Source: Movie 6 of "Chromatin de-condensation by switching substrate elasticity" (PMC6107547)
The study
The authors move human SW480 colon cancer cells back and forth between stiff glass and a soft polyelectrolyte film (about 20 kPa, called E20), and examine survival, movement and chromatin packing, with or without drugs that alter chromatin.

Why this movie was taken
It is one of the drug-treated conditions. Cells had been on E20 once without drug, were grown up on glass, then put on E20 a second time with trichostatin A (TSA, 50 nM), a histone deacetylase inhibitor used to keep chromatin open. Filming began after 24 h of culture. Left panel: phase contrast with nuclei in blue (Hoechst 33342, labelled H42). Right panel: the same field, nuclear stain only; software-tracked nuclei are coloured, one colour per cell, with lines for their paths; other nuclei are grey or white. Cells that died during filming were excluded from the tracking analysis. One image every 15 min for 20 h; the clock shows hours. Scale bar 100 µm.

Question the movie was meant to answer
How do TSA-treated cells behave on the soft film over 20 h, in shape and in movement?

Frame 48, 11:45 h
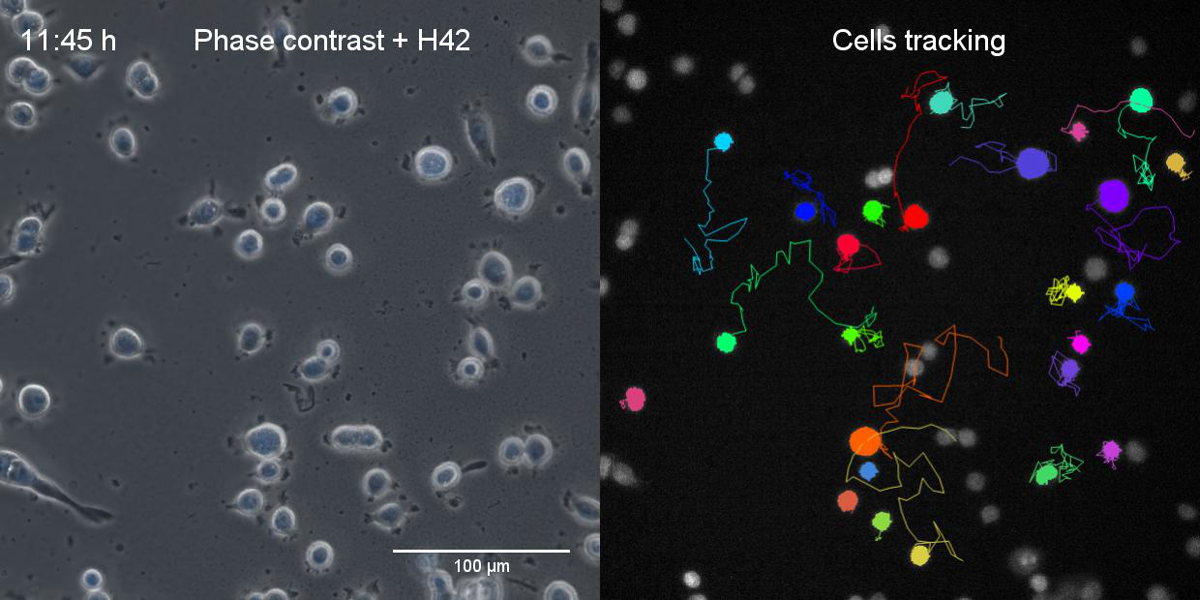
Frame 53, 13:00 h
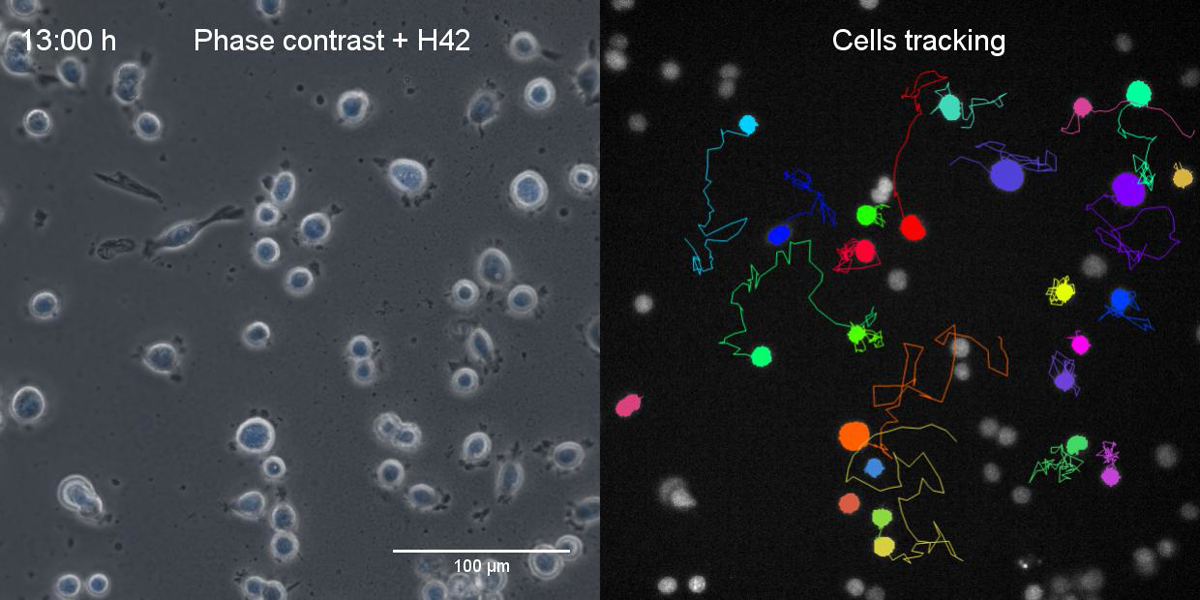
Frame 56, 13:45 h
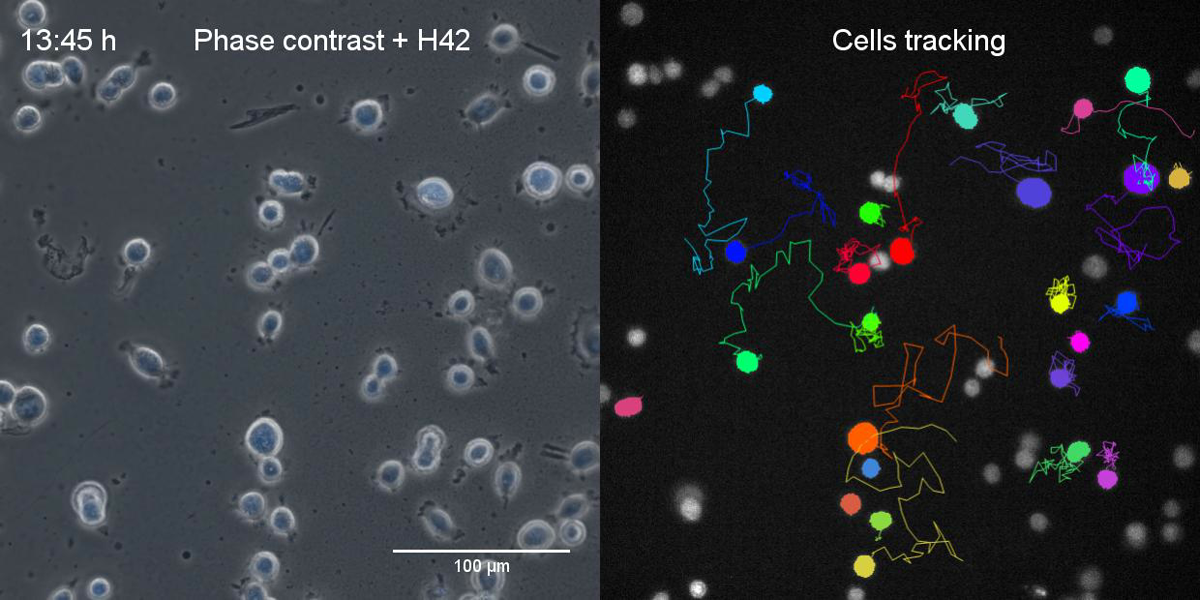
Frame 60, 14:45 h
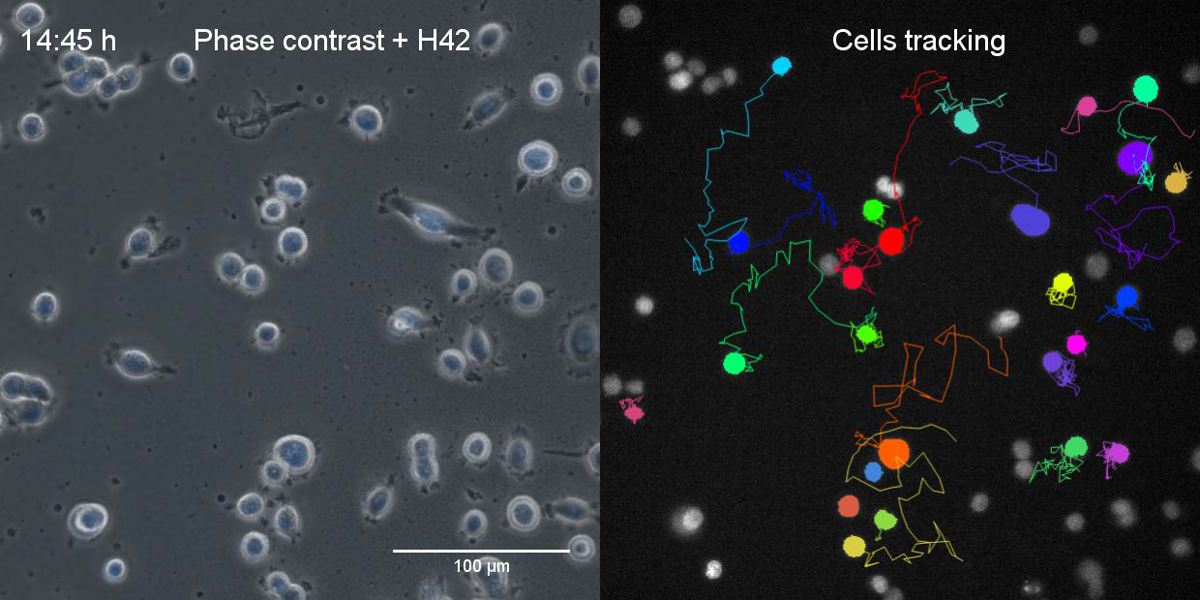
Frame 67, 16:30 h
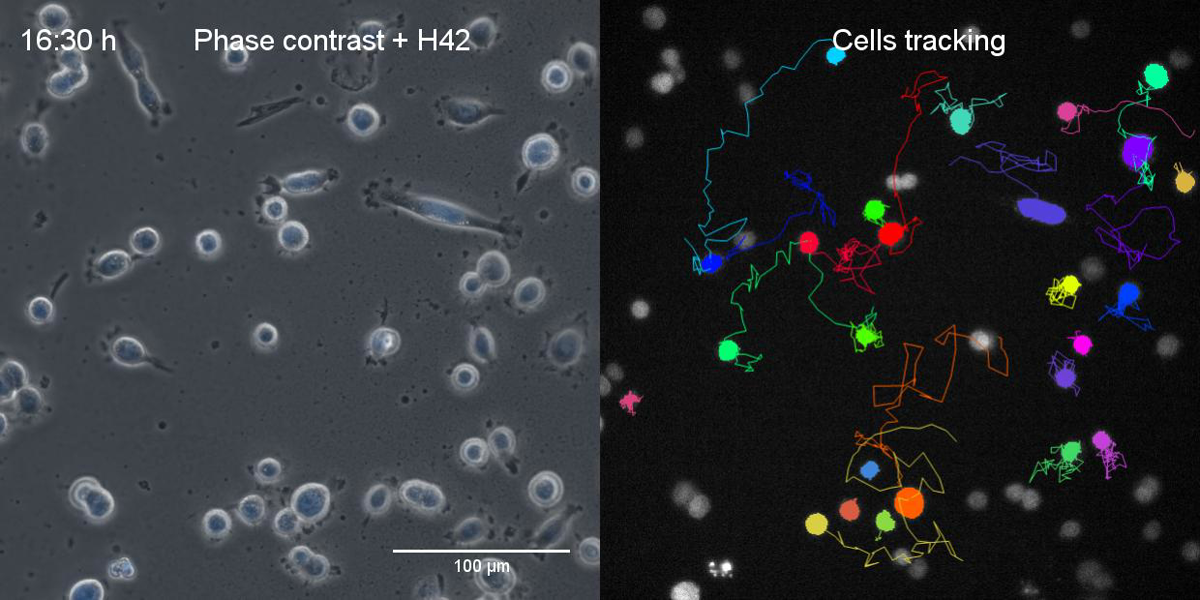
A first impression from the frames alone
A rounded cell keeps one general heading for about 8-9 h after losing its tail and spindle shape. Before release the cell advances away from its stuck tail. After it rounds, its track continues upward and across with few reversals, for a net displacement I estimate at roughly 150 µm by 20:00 h. Most neighbours turn or jitter. The notes treat rounding as loss of polarity, but this cell seems to keep a direction without a spindle shape. Inference: it may hold an internal polarity memory, a cortical-flow (amoeboid-like) mode or an external cue. The large spindle later goes the other way across the field, so bulk drift is unlikely to explain both.

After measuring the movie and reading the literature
A round cancer cell keeps travelling one way
After its long tail let go, one of 24 tracked drug-treated colon cancer cells stayed mostly round yet travelled about 144 µm in a turning but broadly constant direction over 8.5 hours; why is untested, and loose debris swept the same way nearby for part of that time.

Most of these colon cancer cells on a soft film alternate between a round and a spindle shape. The question is whether one cell kept travelling in a set direction after losing its spindle and tail. What drove it cannot be tested here: there is no flow tracer and no image of actin, myosin or centrosome.

The event is real, in one cell. The cell stretches a fixed tail below it, rounds up at about 10:15-10:45 h, and the tail is gone by 11:30 h. I followed it in every later frame; the title overlaps it late on, but the cell stays visible and the track does not switch. By 20:00 h it has gone 144 µm net over a 237 µm path, with 5 of 34 steps backwards. It is the farthest of 24 tracked cells, and the only one above 100 µm of about 13 mostly round ones. It is not perfectly round: it is pointed at 12:30 h and oval several times, and under the title its shape could only be judged by eye.

Several results cut against the first account. The pre-release direction is not kept: heading goes from 81° through 61° and 41° to -13° and 23°. The suggested refutation, debris moving with the cell, is partly met: a needle and a sheet crossed nearby at 30° and 37° while the cell moved at 45°, though about five times faster. Chance matters too: a persistent walk with this cell's own step-to-step persistence reaches 144 µm in about 2 % of sets of 25 tracks, and with higher persistence in 7-57 %.

Drift is not the whole story either. The needle parks while the cell continues, other cells do not share its steps, and another wholly round cell travels 73 µm the opposite way. The spindle crossing the other way is no control, because it is attached.

None of four other movies shows a run this long. A mostly rounded cell in Movie 7 makes a more winding 56 µm run.

The source paper prints this very track in Fig. 6A without comment and reports speeds and shape alternation, not direction by shape. Rounded, persistent movers are known; the nearest paper I opened, in zebrafish, needs confinement. What is left as new is one slow case on an open soft film.

My reading, inferred, is a loosely attached cell taking small re-gripping steps, perhaps nudged by flow. Polarity memory is possible but untested.

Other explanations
1. Passive drift of a barely attached cell in a local current, about 30 %. For: needle (f51-56, 30°) and sheet (f55-60, 37°) of debris crossed the nearby field at about 123 µm/h while the cell went 23 µm/h at 45° (hand-read debris positions); whole-run heading is 29°; constant mean step with uncorrelated residuals is what drift plus jitter gives. The first reader's refutation is met for direction in part of the run, not for speed. Against: the needle parks while the cell moves on; steps do not co-vary positively with 24 other tracks, one cell counted twice (mean r -0.06 ± 0.02; -0.11 and -0.26 for two within 100 µm); mean displacement of other tracks about zero; round and part-round runners go left. The speck correlogram showed no flow but also missed the known debris, so it is not counted. The spindle's opposite travel is no control, as it is attached.
2. Self-sustained polarity without a spindle (memory or cortical flow), about 17 %. For: long run while round, continuing from the tail-pulling phase. Against: heading turns; no stable front or bleb seen; 12 of 13 round cells do not do it; described cortical-flow cells need confinement.
3. Track switch, stage drift or splice, about 3 %. Against; summed stage shift under 3 px.

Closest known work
PMC6107547 (source; opened): same cell's path plotted; roundness against direction not analysed.
PMC4328143 (nearest on mechanism; passages opened): zebrafish stable-bleb cells move persistently without a spindle, by cortical flow. Differs: pear shape, 17 µm/min, non-motile on adhesive 2D substrates unless confined. Left as new: one slow, round SW480 cell on an open soft film after tail release, cause unknown.
PMC10165398 (passages opened): interphase HeLa cells round up on losing adhesion. Differs: detachment induced, no directional runs.
PMC5363831 (not opened; abstract opening): bleb-forming human colon cancer cells and amoeboid movement; topic is actin isoforms.
PMC13286362 (not opened; abstract opening): review of rounded low-adhesion cancer cell migration.

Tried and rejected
Track switch under the title. Stage drift. Field-wide flow on cells: not seen. Speck-flow correlogram failed its positive control and is not counted. Automatic linking of all nuclei is approximate; official colour tracks used instead (which counted one cell twice: 24 distinct). Halo shape score misses some spindle frames (the 85 µm cell scores round but is a spindle at f50-55) and reads touching neighbours as elongation, so 13 round cells is approximate. First pass over the other movies gave no output and was redone.

